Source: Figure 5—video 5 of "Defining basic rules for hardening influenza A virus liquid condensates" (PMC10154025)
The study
The authors infect human lung A549 cells with influenza A virus (PR8). Viral ribonucleoproteins (vRNPs: viral RNA, nucleoprotein NP and polymerase) gather in cytosolic viral inclusions together with the host protein Rab11a. They change temperature, component concentration or vRNP interactions and test the inclusions' material properties.

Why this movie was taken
It is the control, A549 cells stably expressing GFP with normal Rab11a levels, for comparison with cells overexpressing GFP-Rab11a. Cells were infected and transfected with mCherry-NP, a proxy for vRNPs, then given nocodazole (10 µg/ml, 2 h, from 12 h after infection) to depolymerise microtubules and reduce inclusion movement. A small region in the centre of one inclusion was photobleached. One panel, pseudo-coloured by intensity (brighter means more signal), presumably the mCherry-NP channel. The yellow box probably marks the inclusion with the bleached region; this is not stated. 1 s per frame; printed clock 00:00:00 to 00:01:58. Scale bar 10 µm.

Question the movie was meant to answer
What happens to the NP signal within the targeted inclusion after part of it is bleached?

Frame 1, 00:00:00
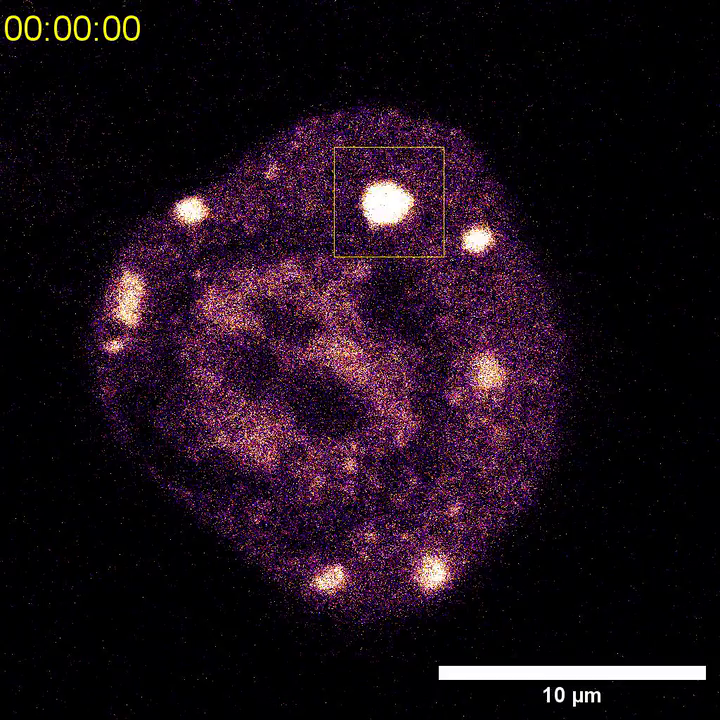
Late in infection, this A549 cell is exporting viral genomes and concentrating them in cytosolic inclusions. NP coats each viral RNA segment, with a polymerase bound at its ends, to form a vRNP. In other work, vRNPs made in the nucleus are exported and bind Rab11a on recycling-endosome membranes. They then gather into inclusions near ER exit sites, thought to be where the eight different segments meet before packaging into virions. mCherry-NP, used here as a proxy for vRNPs, fills a broad, patchy central region, probably the nucleus, whose dark voids may be nucleoli. It is fainter through the cytosol and strongest in several peripheral inclusions. Most are compact and roundish, one near the cell edge is elongated, and the boxed one is the largest, about 2 µm across. Round outlines fit a liquid-like condensate but do not prove one.

Nocodazole has removed the microtubule tracks, so long-range transport and fusion should be reduced. Bleaching the inclusion's centre will test whether NP moves within it: unbleached molecules could mix in from the rim, or exchange with the dilute cytosolic pool. The boxed inclusion shows no dark spot, so it appears to be still unbleached, although its signal is saturated and could hide internal differences.

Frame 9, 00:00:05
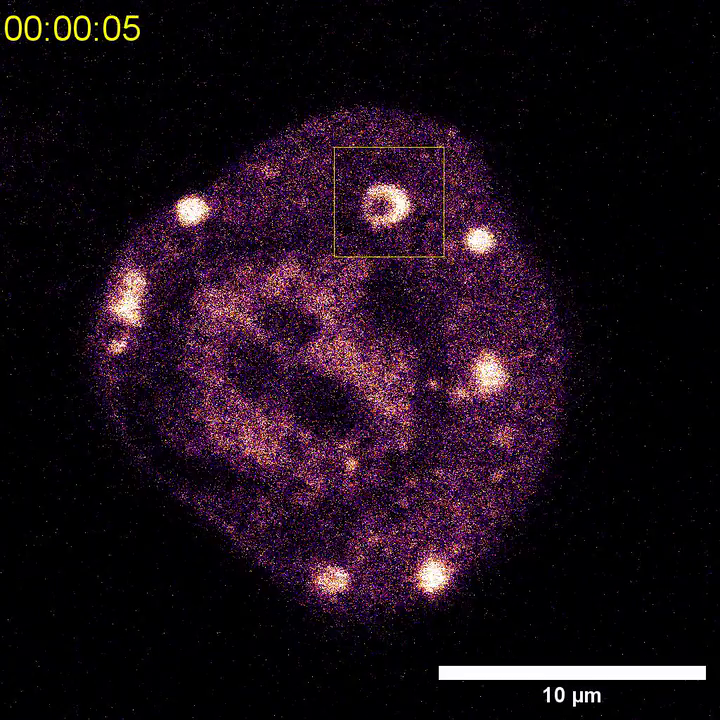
The inclusion now holds two populations of NP, one fluorescent and one dark. Between 4 and 5 s the laser destroyed mCherry in part of its interior, leaving a dim pit about 0.7 µm wide inside a ring that is thick on the side facing the nearest neighbouring inclusion and thinner on the opposite side. The vRNPs in the pit are presumably still there, just no longer visible. The inclusion keeps its outline, and the other inclusions stay bright, so the loss is local and the structure has not dissolved.

The sharp pit in this first bleached frame shows that NP did not fully mix across the inclusion within about a second. That is expected if large vRNPs, probably tethered to Rab11a membranes, move far more slowly than free protein. It does not yet separate a viscous liquid from a solid. The rim has also dimmed, either from stray bleaching light or from some mixing during the pulse.

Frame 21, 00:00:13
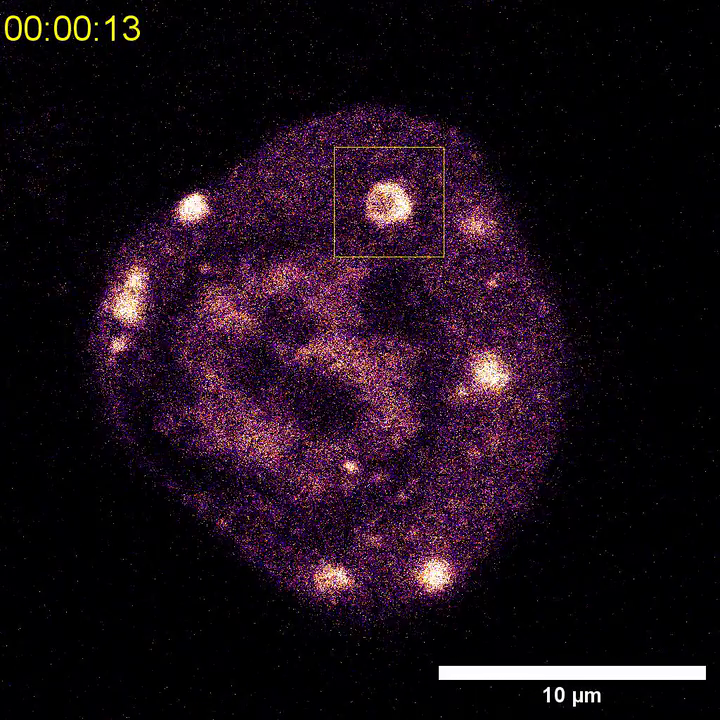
NP has begun to move back into the bleached part of the inclusion. The pit lies at about 40% of the brightness of the thick rim just after the bleach and at roughly 50-55% by 13 s, so it is shallower but still plainly there. The thin side of the ring brightens too. The inclusion stays round and in place, so unbleached vRNPs are probably mixing with bleached ones inside it, as in a viscous liquid; a rigid solid should keep the pit sharp. Such partial filling of a pit 0.6-0.7 µm wide in 8 s implies diffusion of the order of 10⁻³ µm²/s, far slower than free protein and plausible for large, membrane-tethered vRNPs.

The source is not settled: the thick rim does not visibly dim, so exchange with the cytosol, or with unbleached layers above and below, could contribute.

At the cell edge, the elongated inclusion develops a waist from about 10 s, as if beginning to divide. The nearest neighbouring inclusion fades from about 8 s while shifting slightly. It has probably drifted out of focus, since the others stay bright, so nocodazole has not stopped all movement.

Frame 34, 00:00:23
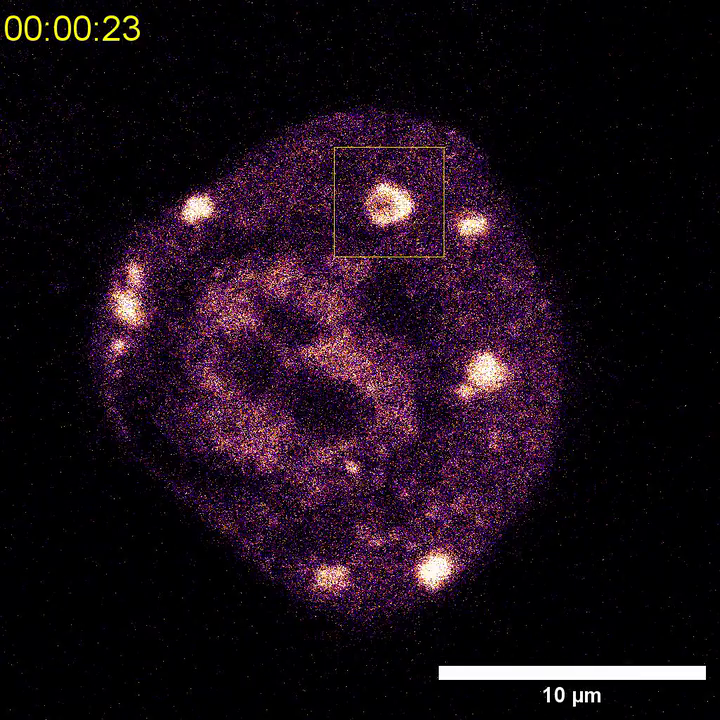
The NP in the targeted inclusion has still not fully mixed about 18 s after the bleach. The pit remains visible throughout the interval at a little over half the brightness of the thick rim, off-centre, with that rim still facing the nearest neighbouring inclusion. Filling is therefore slow, and little is gained between 13 and 23 s.

That the asymmetry keeps its orientation argues against the inclusion rotating. Exchange with the cytosolic pool is evidently not fast enough to erase the pit either. Slow rearrangement of large vRNPs, probably held together by Rab11a membranes and mutual interactions, would explain this, but a viscous liquid and a more gel-like material both remain possible.

The elongated inclusion at the cell edge is dividing into two lobes, whose centres move from about 0.8-1.0 to 1.2 µm apart while NP signal still bridges them. This looks like fission in progress, though two touching inclusions drawing apart would look the same. The nearest neighbour brightens and dims repeatedly, supporting small movements through the focal plane. A small NP punctum sits on the nuclear side of the large perinuclear inclusion without visibly merging.

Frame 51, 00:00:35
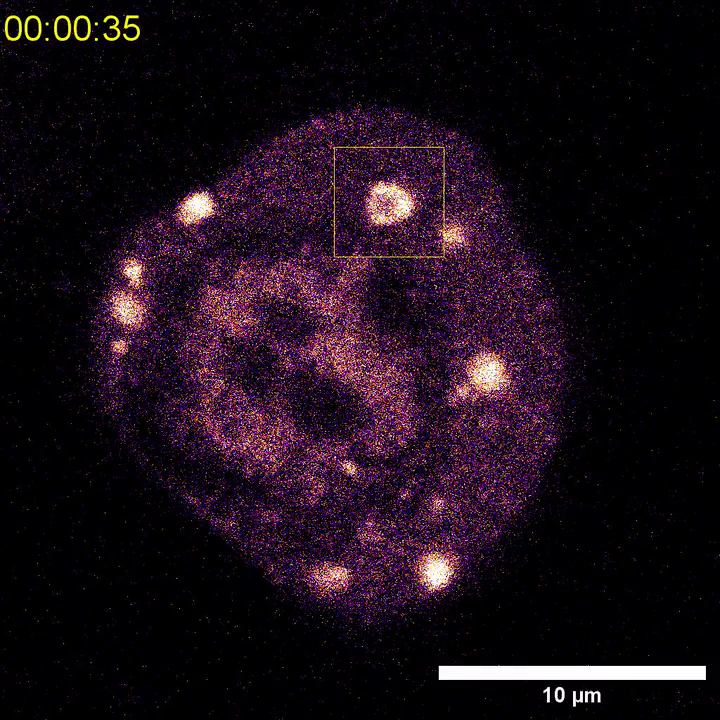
Fluorescent NP keeps seeping into the bleached part of the targeted inclusion. The dim pit persists, but about 30 s after the bleach it has risen to roughly two thirds of the brightness of the thick rim, from a little over half at 23 s. If NP spreads by simple diffusion inside the inclusion, this course fits about 2-3 × 10⁻³ µm²/s. vRNPs probably exchange neighbours slowly, held by mutual contacts and Rab11a membranes; a very viscous liquid and a slowly rearranging gel both still fit.

The elongated cell-edge inclusion has come apart into two bodies: the bridge thins, a clear gap shows by about 27 s, and the centres are about 1.4 µm apart at 35 s. Fission is the likeliest reading, and it happens without microtubules to pull on the lobes.

The nearest neighbour, mostly after 25 s, dims and shifts roughly 0.7-0.8 µm, bringing it closer to the targeted inclusion without touching it. This probably reflects diffusion, ER or other membrane motion, partly out of the focal plane. The punctum on the nuclear side of the perinuclear inclusion remains distinct.

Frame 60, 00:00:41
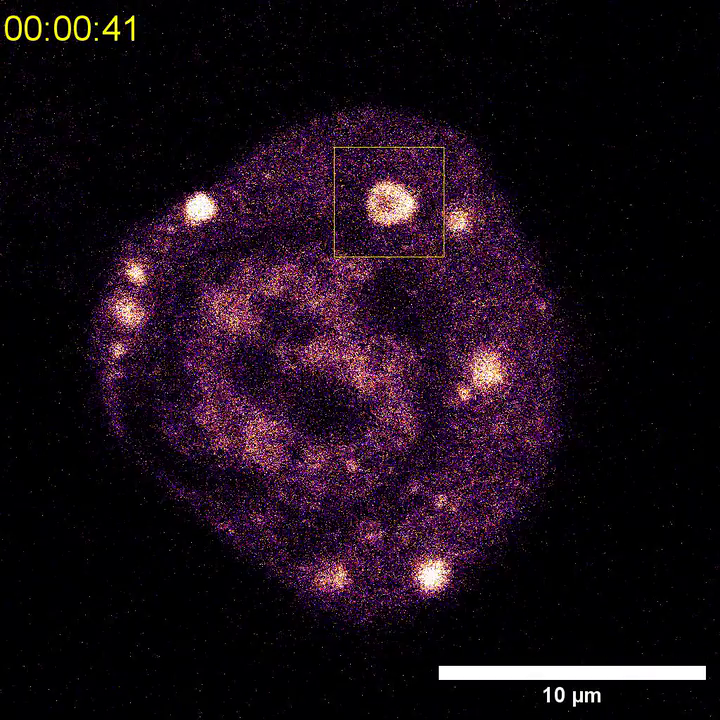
The targeted inclusion is still mixing its NP slowly, about 36 s after the bleach. The dim interior persists, with the thicker unbleached rim still on the side toward the nearest neighbour, but it has climbed slightly further, to about 70% of that rim's brightness. The rim itself has hardly dimmed, so the gain is in the bleached zone: vRNPs spreading from the rim can explain it, and some supply from the cytosol or from layers above and below cannot be excluded.

The nearest neighbour moves about 0.6 µm, mostly by 38 s, after fading at 37-38 s and brightening again as it returns toward focus. It passes alongside the targeted inclusion rather than coming closer, so this is probably undirected jiggling, not an approach toward fusion. The two bodies at the cell edge draw slightly further apart, to about 1.5 µm. The punctum beside the perinuclear inclusion remains separate; either they do not truly touch, or something, perhaps Rab11a membranes or high viscosity, delays coalescence.

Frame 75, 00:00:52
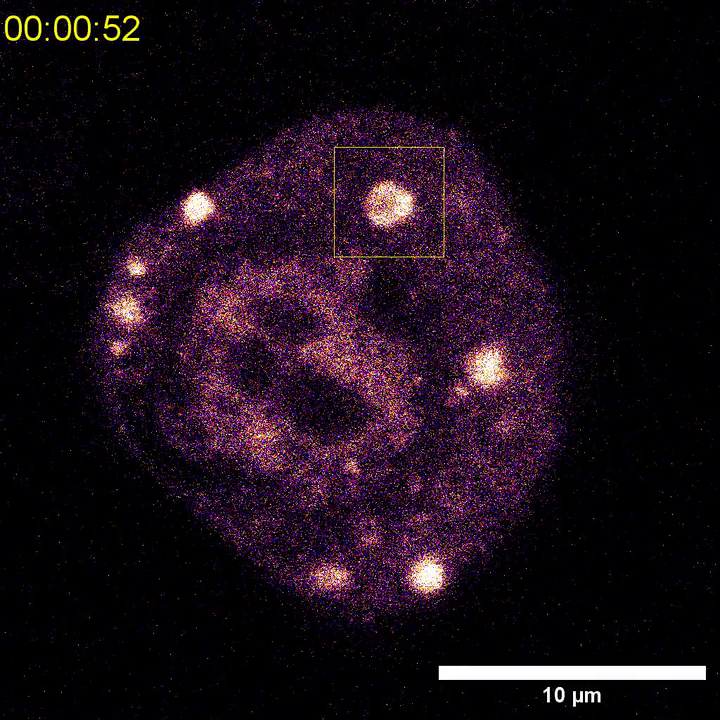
The targeted inclusion still keeps its bleached and unbleached NP partly separate, about 47 s after the bleach. The dim interior remains off-centre, with the thicker rim on the same side. It gains only a little over these 11 s, reaching slightly above 70% of the rim's brightness, so single frames seem to vary without a trend although the pit is slowly filling. The inclusion stays compact and roughly round while its vRNPs exchange places, which still fits either a very viscous liquid or a gel that rearranges slowly.

The nearest neighbour is still present at 47 s and all but gone from view from 49 s onward. It probably moved out of the focal plane, continuing its earlier wandering. Dissolution is less likely because the other large inclusions persist, and it did not visibly touch or enlarge the targeted one. The cell-edge bodies reach about 1.7 µm apart, so their separation is lasting so far. The punctum on the nuclear side of the perinuclear inclusion remains separate, with no sign of merging.

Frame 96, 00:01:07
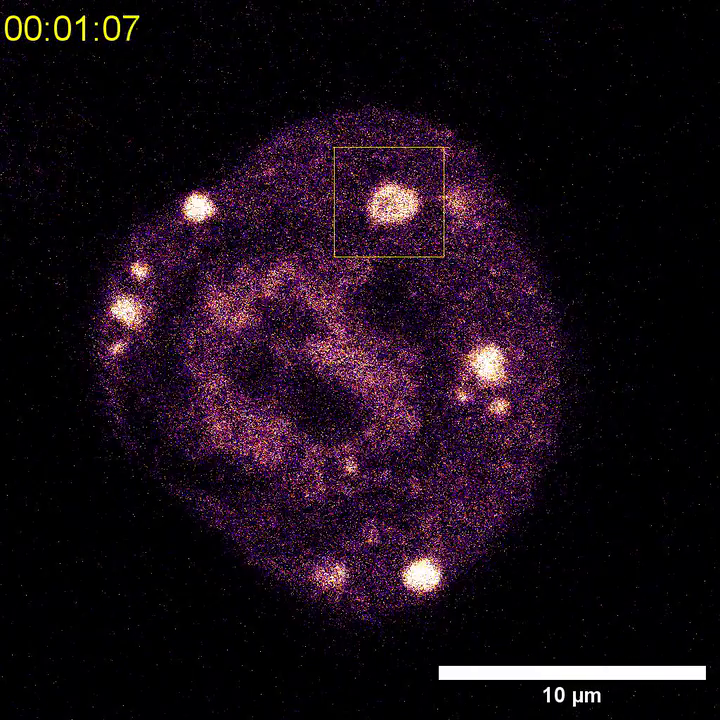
Bleached and unbleached NP in the targeted inclusion continue to mix slowly. About 62 s after the bleach its interior has reached nearly 80% of the thick rim's brightness, up from just over 70% at 52 s, so the pit is now shallow and in single frames looks faint and mottled. The outline looks slightly oval at 67 s, perhaps from gentle deformation or tilt; one frame cannot show relaxation.

A dim inclusion reappears on the neighbour's side from 55 s, sharpest at about 64 s, then blurs again, about 2.4 µm from the target's centre. It is probably the same neighbour re-entering focus, which strengthens the case against dissolution.

A second, outer punctum comes into view on the far side of the perinuclear inclusion from the nuclear-side one. It brightens as it travels toward the large inclusion, the centres closing from about 2.3 to 1.5 µm by 67 s. Neither punctum merges. Small inclusions thus still meet by wandering without microtubules, at a pace that random motion could explain.

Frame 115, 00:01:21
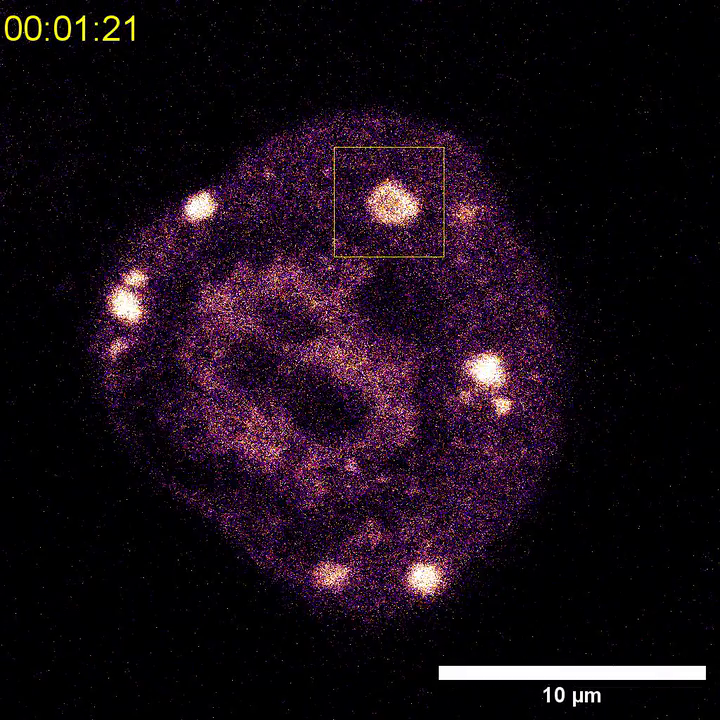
The targeted inclusion still keeps bleached and unbleached NP partly apart about 76 s after the bleach. Its dim interior stays at close to 80% of the thick rim's brightness through this interval, so mixing has slowed or paused; that is expected as the difference driving it shrinks, though noise is of similar size. The outline varies slightly without a trend, which does not distinguish a very viscous liquid from a gel.

At the cell edge, the smaller inclusion and its larger partner draw together again, their centres closing from about 1.5 to 1.1 µm, mostly after 73 s. They nearly touch but remain distinct. The outer punctum beside the perinuclear inclusion also comes a little closer, to about 1.4 µm, without merging, while the nuclear-side punctum fades from about 77 s, probably out of focus. Residual motion can thus bring inclusions together without microtubules. Whether contact leads to coalescence is not yet shown. The targeted inclusion's neighbour fades and reappears faintly, consistent with continued wandering through focus.

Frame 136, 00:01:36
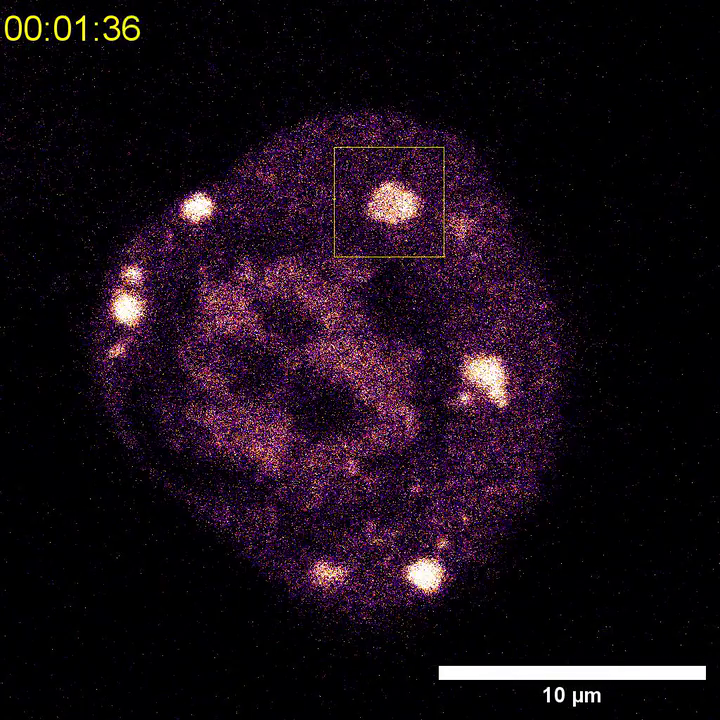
The large perinuclear inclusion and the outer punctum now appear to be coalescing. The punctum edges closer and is still distinct at 85 s, then a bridge of NP signal joins the two by 87 s. From 90 to 96 s they form one continuous teardrop about 2.2 µm long with no visible gap. Fusion is the likeliest reading, though two inclusions pressed together or overlapping below the resolution limit would look similar. If they have fused, the tail has not rounded up about 9 s after joining. Surface tension is therefore pulling slowly against a viscous interior, or Rab11a membranes and vRNP contacts resist the flow. The nuclear-side punctum, faint since 77 s, sharpens again by 96 s and stays separate.

The pair at the cell edge stayed about 1.1 µm apart until about 90 s and then drew away to about 1.3 µm, so a close approach does not guarantee merging.

The targeted inclusion evens out further: its interior rises from about 80% to 85-90% of the thick side's brightness by 96 s, as slow vRNP mixing would produce. Its neighbour brightened briefly at 90 s, then faded, still wandering through focus.

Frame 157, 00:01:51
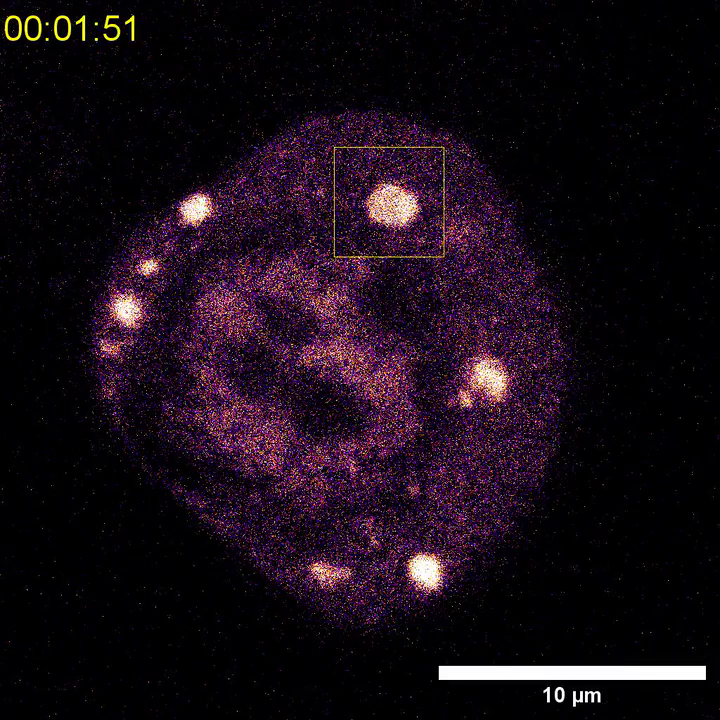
The large perinuclear inclusion seems to be absorbing the outer punctum that joined it, which strengthens the case for fusion. The tail is still distinct at 98-101 s, then shortens, and the body's length falls from about 2.1 µm at 98 s to 1.6 µm by 107-111 s, leaving a blunter, still elongated shape. Partial rounding over roughly 20 s across about 1 µm fits surface tension working against a very viscous interior. But the inclusion also dims and its visible area ends smaller than before the two met, so part of the change must be tilt or movement out of focus. The nuclear-side punctum is bright again and seems to touch the body around 100-105 s, but remains a separate lobe, so contact does not guarantee rapid merging.

The targeted inclusion is now roundish and nearly even about 106 s after bleaching, its interior at close to 90% of the brightness of the once thick rim. Its vRNPs have mixed slowly.

The cell-edge pair separates further, from about 1.3 to 1.8 µm, so that encounter ended without fusion.

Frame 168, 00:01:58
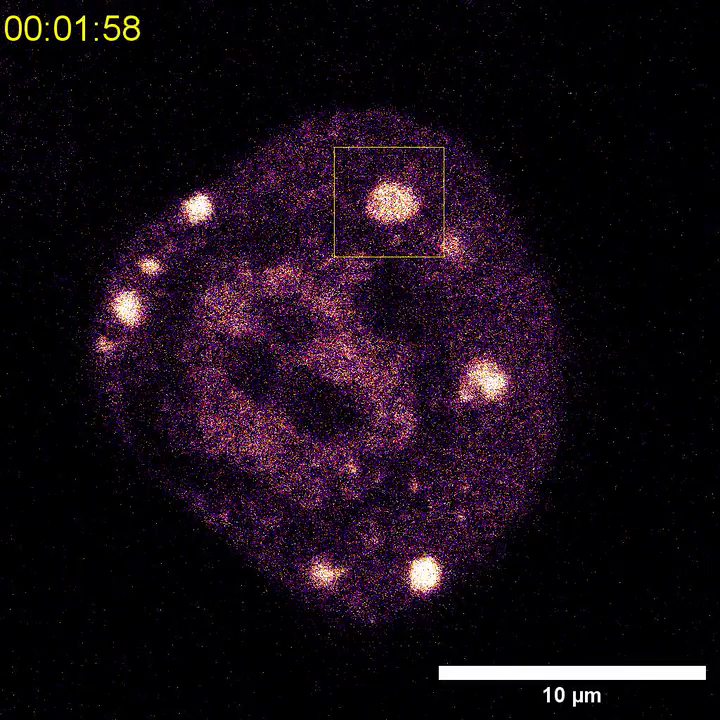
By the end of the movie, about 113 s after the bleach, the NP left fluorescent in the targeted inclusion is largely redistributed. Its interior stands at about 90% of the brightness of the originally thick side, leaving only a shallow, sloping difference where there was a ring. The inclusion remains compact and dimmer than before bleaching, which fits surviving labelled vRNPs spreading among bleached ones. Its total signal has not fallen since the bleach, however, while the nucleus has faded by about a sixth under imaging, so some fluorescent NP has probably also arrived from the cytosol or from unbleached layers above and below. Mixing over a minute or more suggests a very viscous, liquid-like material, but a slowly rearranging gel is not excluded.

The nuclear-side punctum stays a lobe on the perinuclear inclusion, less clearly set off in the last frames, which could be slow coalescence, overlap or focus. The target's wandering neighbour returns to focus at 117 s, still about 2.7 µm away, so it neither dissolved nor fused. The cell-edge pair is now about 1.9 µm apart.

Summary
Influenza genomes travel as NP-coated vRNPs. Other work shows them gathering with Rab11a membranes in liquid-like cytosolic inclusions near ER exit sites [PMC6456594], where segments probably meet before packaging. In this nocodazole-treated cell, inclusions persisted as compact, often roundish bodies. Bleaching at 4–5 s made a dim, off-centre pit in the largest one. The pit then filled slowly and fairly steadily: about 40% of the thick rim's brightness just after the bleach, a little over half at 23 s, just over 70% at 52 s, close to 80% at 81 s and about 90% by the end. Meanwhile an elongated inclusion at the cell edge came apart into two bodies between about 10 and 27 s. An outer punctum approached the perinuclear inclusion from about 52 s, joined it at about 87 s and was apparently absorbed by about 110 s, while a nuclear-side punctum stayed a separate lobe. Together this suggests very viscous, liquid-like bodies that can still divide and merge without microtubules, though a slowly rearranging gel remains possible.

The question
NP in the targeted inclusion redistributes slowly and is nearly even within two minutes. The contrast closes with a time constant of about a minute (half in about 40 s), and a simple internal-diffusion model fits roughly 2–3 × 10⁻³ µm²/s. In a companion movie of a drug-hardened inclusion the bleached pit stays visible for the whole two minutes, so the filling here is a sign of fluidity; in the companion movie with extra Rab11a it fills sooner, by about 45 s, but each is one inclusion. The source is only partly answered. The thick side of the rim dims while the thin side and pit brighten, as spreading within the inclusion predicts. But the nucleus fades about as much through imaging as the rim does, and the inclusion's total signal does not fall, so some resupply from cytosol or from above and below the plane is likely. Clipped brightness in the rim and the non-linear display prevent a firm rate or split.

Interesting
1. The cell-edge inclusion thins at a waist, separates by about 27 s to 1.4 µm, closes to 1.1 µm at 80–90 s and ends 1.9 µm apart. Fission is likely, though two touching inclusions drawing apart would look alike. Earlier work found that nocodazole greatly reduces fusion and fission [PMC6456594], so this would be a rare event. Their failure to re-fuse on close approach may mean membranes keep them apart. Fast 3D imaging with a Rab11a marker would help.

2. The perinuclear inclusion apparently absorbed the outer punctum over about 20 s while the nuclear-side one stayed a lobe. Perhaps surface composition or a membrane barrier decides which contacts merge. I am moderately confident of fusion, since the body also dimmed. Photoconverting one partner would show whether contents mix.

3. The target's neighbour wandered by 1–2 µm and through focus without microtubules, while several inclusions barely moved. Inclusion movements have been seen to match those of the ER [PMC6456594], so some may ride on moving ER and others be anchored to it or to the cortex. The difference is clear, the mechanism is a guess. Tracking in 3D with ER labelling and actin inhibition would test it.

